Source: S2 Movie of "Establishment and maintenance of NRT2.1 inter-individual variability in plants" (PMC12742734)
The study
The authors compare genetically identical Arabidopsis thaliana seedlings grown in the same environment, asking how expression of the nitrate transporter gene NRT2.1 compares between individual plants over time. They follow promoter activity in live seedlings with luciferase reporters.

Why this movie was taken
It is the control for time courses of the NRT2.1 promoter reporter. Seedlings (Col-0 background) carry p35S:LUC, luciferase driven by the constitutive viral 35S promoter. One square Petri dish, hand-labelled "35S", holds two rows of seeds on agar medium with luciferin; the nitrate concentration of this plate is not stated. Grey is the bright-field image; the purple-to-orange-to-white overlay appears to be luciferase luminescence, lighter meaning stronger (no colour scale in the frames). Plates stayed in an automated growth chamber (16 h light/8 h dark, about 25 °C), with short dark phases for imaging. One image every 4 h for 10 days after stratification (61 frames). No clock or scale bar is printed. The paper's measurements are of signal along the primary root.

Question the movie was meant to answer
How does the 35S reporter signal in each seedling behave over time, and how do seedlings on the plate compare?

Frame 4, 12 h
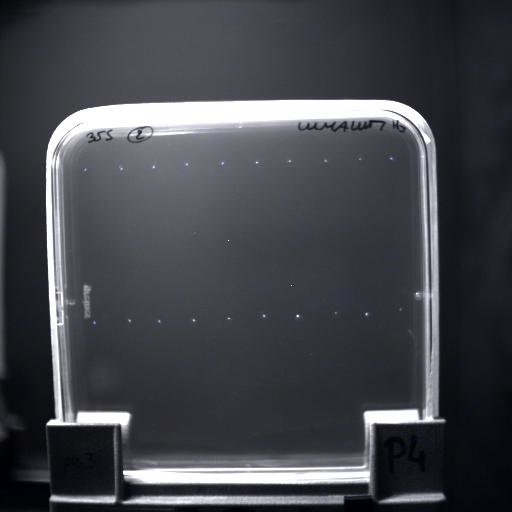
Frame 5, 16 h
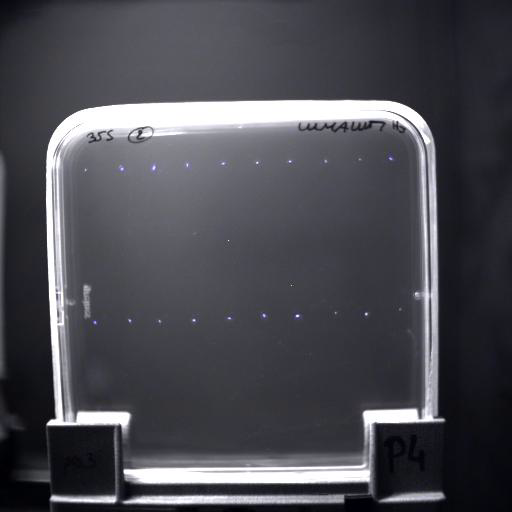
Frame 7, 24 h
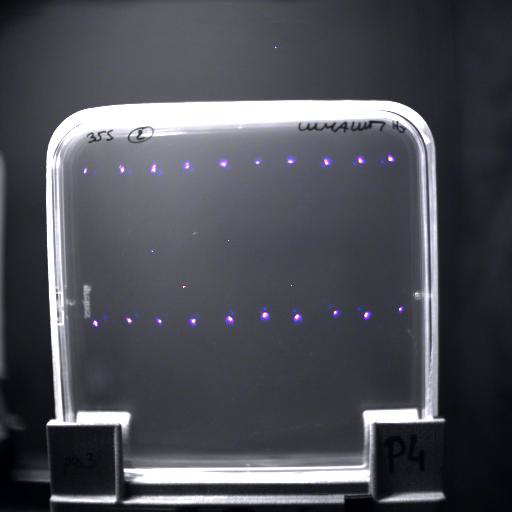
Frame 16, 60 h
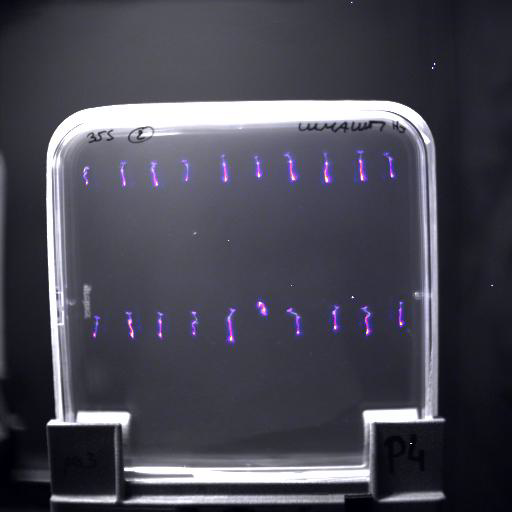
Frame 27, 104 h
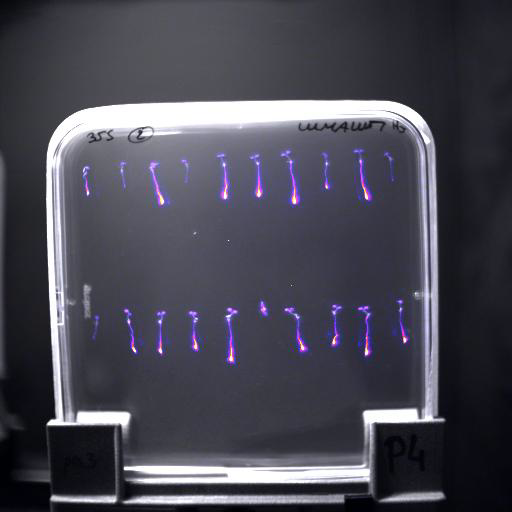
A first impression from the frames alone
The earliest-glowing seeds are mostly the ones that later fail to grow a normal root. Seen: the six seeds with the clearest glow at 16 h are upper 2, 3, 10 and lower 1, 6, 7. Four of these six later arrest (upper 2, upper 10, lower 1) or show no primary root (lower 6). Of the other fourteen, only upper 4 arrests. The notes said early rank predicts later output poorly, but did not compare onset with fate. Inference: very early light may mark a cracked or leaky coat that admits luciferin and oxygen too soon, a damaged embryo, or early waking that uses up reserves. The slow growers upper 1 and 8 were late, so delay is not purely protective. The pattern is post hoc, in one plate with few plants.

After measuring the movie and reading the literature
Seeds that glowed first often failed later
On one dish of 20 genetically identical Arabidopsis seeds, all five seedlings whose roots later failed were among the first seven to light up, but on the one other dish available only three of the first seven failed, which is what chance would give.

The decisive test, a second 35S plate with raw counts, could not be run, and the only replication available came out against the claim: on the NRT2.1 plate 3 of the 7 earliest seeds fail, where 2.8 are expected. The finding is therefore a one-plate association.

A 35S:LUC seed glows when living tissue meets luciferin, oxygen and ATP (established knowledge), so first light might say when a seed wakes. On this plate the reader's observation holds. At 16 h the six named seeds are exactly the six strongest, and upper 4, the remaining failure, is seventh. All five failures, four arrested and one rootless, lie in the first seven of twenty. The separation survives different image measures (AUC 0.84-0.92), loss of any one failure, and adjustment for illumination, seed brightness and row. Allowing for choice of frame, p is 0.024.

The limits are as clear. The lead, 3.5 h in the median, is shorter than the frame interval. It has gone by 24 h in colour signal, and the failures end dimmer than the rest. Upper 3 and lower 7 lit equally early and grew well. Without the row ends p is 0.08. Early signal does not predict root length overall or among survivors.

Whether first light reports germination is inferred. Early signal goes with extent at 24-28 h on both plates, but brightness can inflate extent and the 35S correlation fades by 32 h. The failures themselves are not significantly longer, and NRT2.1 failures are shorter at 36 h. Cracked coats, damaged embryos and spent reserves are untested here. The NRT2.1 promoter comes on later, so that plate is a weak test, yet it gives no support; leaving out two nearly rootless seeds raises the AUC at most to 0.74 (p 0.125), a post hoc choice.

The source reports arrest at about three days and suggests failed autotrophy. Fig 3A omits seedlings without lateral roots and Fig 3C gives length only; a reviewer figure shows other reporters. Onset against fate is not shown. The nearest paper opened finds fast initial water uptake in low-quality soybean samples; what would be new is a link within individual reporter seeds.

My verdict: confirmed on one plate, mechanism unknown, more likely chance than rule. Scoring onset on the authors' other 35S plates, with arrested seedlings kept in and fate scored blind, would decide it.

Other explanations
1. Chance plus post hoc choice, about 55%. For: five failures, one plate, S1 at chance (3 of 7). Against: permutation p 0.024; U4, not counted as early by the reader, proved seventh. A simulation with the 35S effect size makes S1's AUC of 0.55 or less rare (0.0001; 0.058 for the six-failure subset at 0.74), but only if NRT2.1 light reports waking as well as 35S does, which is untested. 2. Weak seeds that wake early and stall, a common cause in seed quality, about 15%. For: early light, then dimming below the others by 36-80 h. Against: no vigour measure; NRT2.1 failures are late or average and shorter at 36 h. 3. Cracked or leaky coat admitting luciferin or oxygen, about 10%. For: U2 and L1 light early then stay low at 24 h; coat lipid layers govern permeability and viability in mutants. Against: U3 and L7 early and healthy; L6 remains among the brightest to 32 h; no dye. 4. Reserve exhaustion from early waking, about 5%. For: arrest near 3 d fits failed autotrophy. Against: a lead under one frame interval is small beside three days. 5. Illumination or display artefact, about 5%: local illumination unrelated to fate (AUC 0.53) and adjustment leaves AUC 0.92; seed brightness correlates with early signal (rho 0.54) but not fate. Remainder (10%): plate-specific or unidentified cause.

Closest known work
Nearest: PMC8539353 (passages opened): low-quality soybean seeds take up water faster at first, and initial velocity correlates weakly with abnormal seedlings. Same: fast start with poor seedling. Differs: species, water not light, samples of differing quality rather than individuals. PMC12742734 (source, opened): same plates and arrest, no onset comparison. PMC8169117 (passages opened): isogenic Arabidopsis vary in germination time through an ABA-GA switch and non-destructive tracking of expression in seeds is called for; no later root arrest in the passages read. PMC4683086 (passages opened): cutin mutants have permeable endosperm, low viability and dormancy; mutants, not siblings. PMC7446287 (passages opened): native ultra-weak light from single seedlings rises with growth; opposite direction. PMC10480265 (passages opened): sugar starvation in darkness irreversibly ends root meristem activity; arrest, not prediction. What is left as new, if it repeats: reporter onset in a single seed preceding that seed's root arrest. None of ten searches returned it.

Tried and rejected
Illumination, seed brightness and row: adjusted AUC 0.92. Dependence on one seed: 0.87-0.88 dropping each failure. Faster growth of failures: not significant; by 48 h they are shorter (AUC 0.19, p 0.045; without L6 0.23, p 0.11). First extent measure discarded for early growth because of the mark beside L1; it had given rho 0.69 at 32 h, which fell to 0.30 when remeasured. The 24/16 h fold-rise (p 0.004) is not independent, since it divides by the 16 h signal; absolute gain does not differ (AUC 0.35, p 0.35). The 12 h frame is not relied on: near noise, and not seen in total brightness. A graded link with final length is absent. A check failed on a syntax error and was rerun as a check.

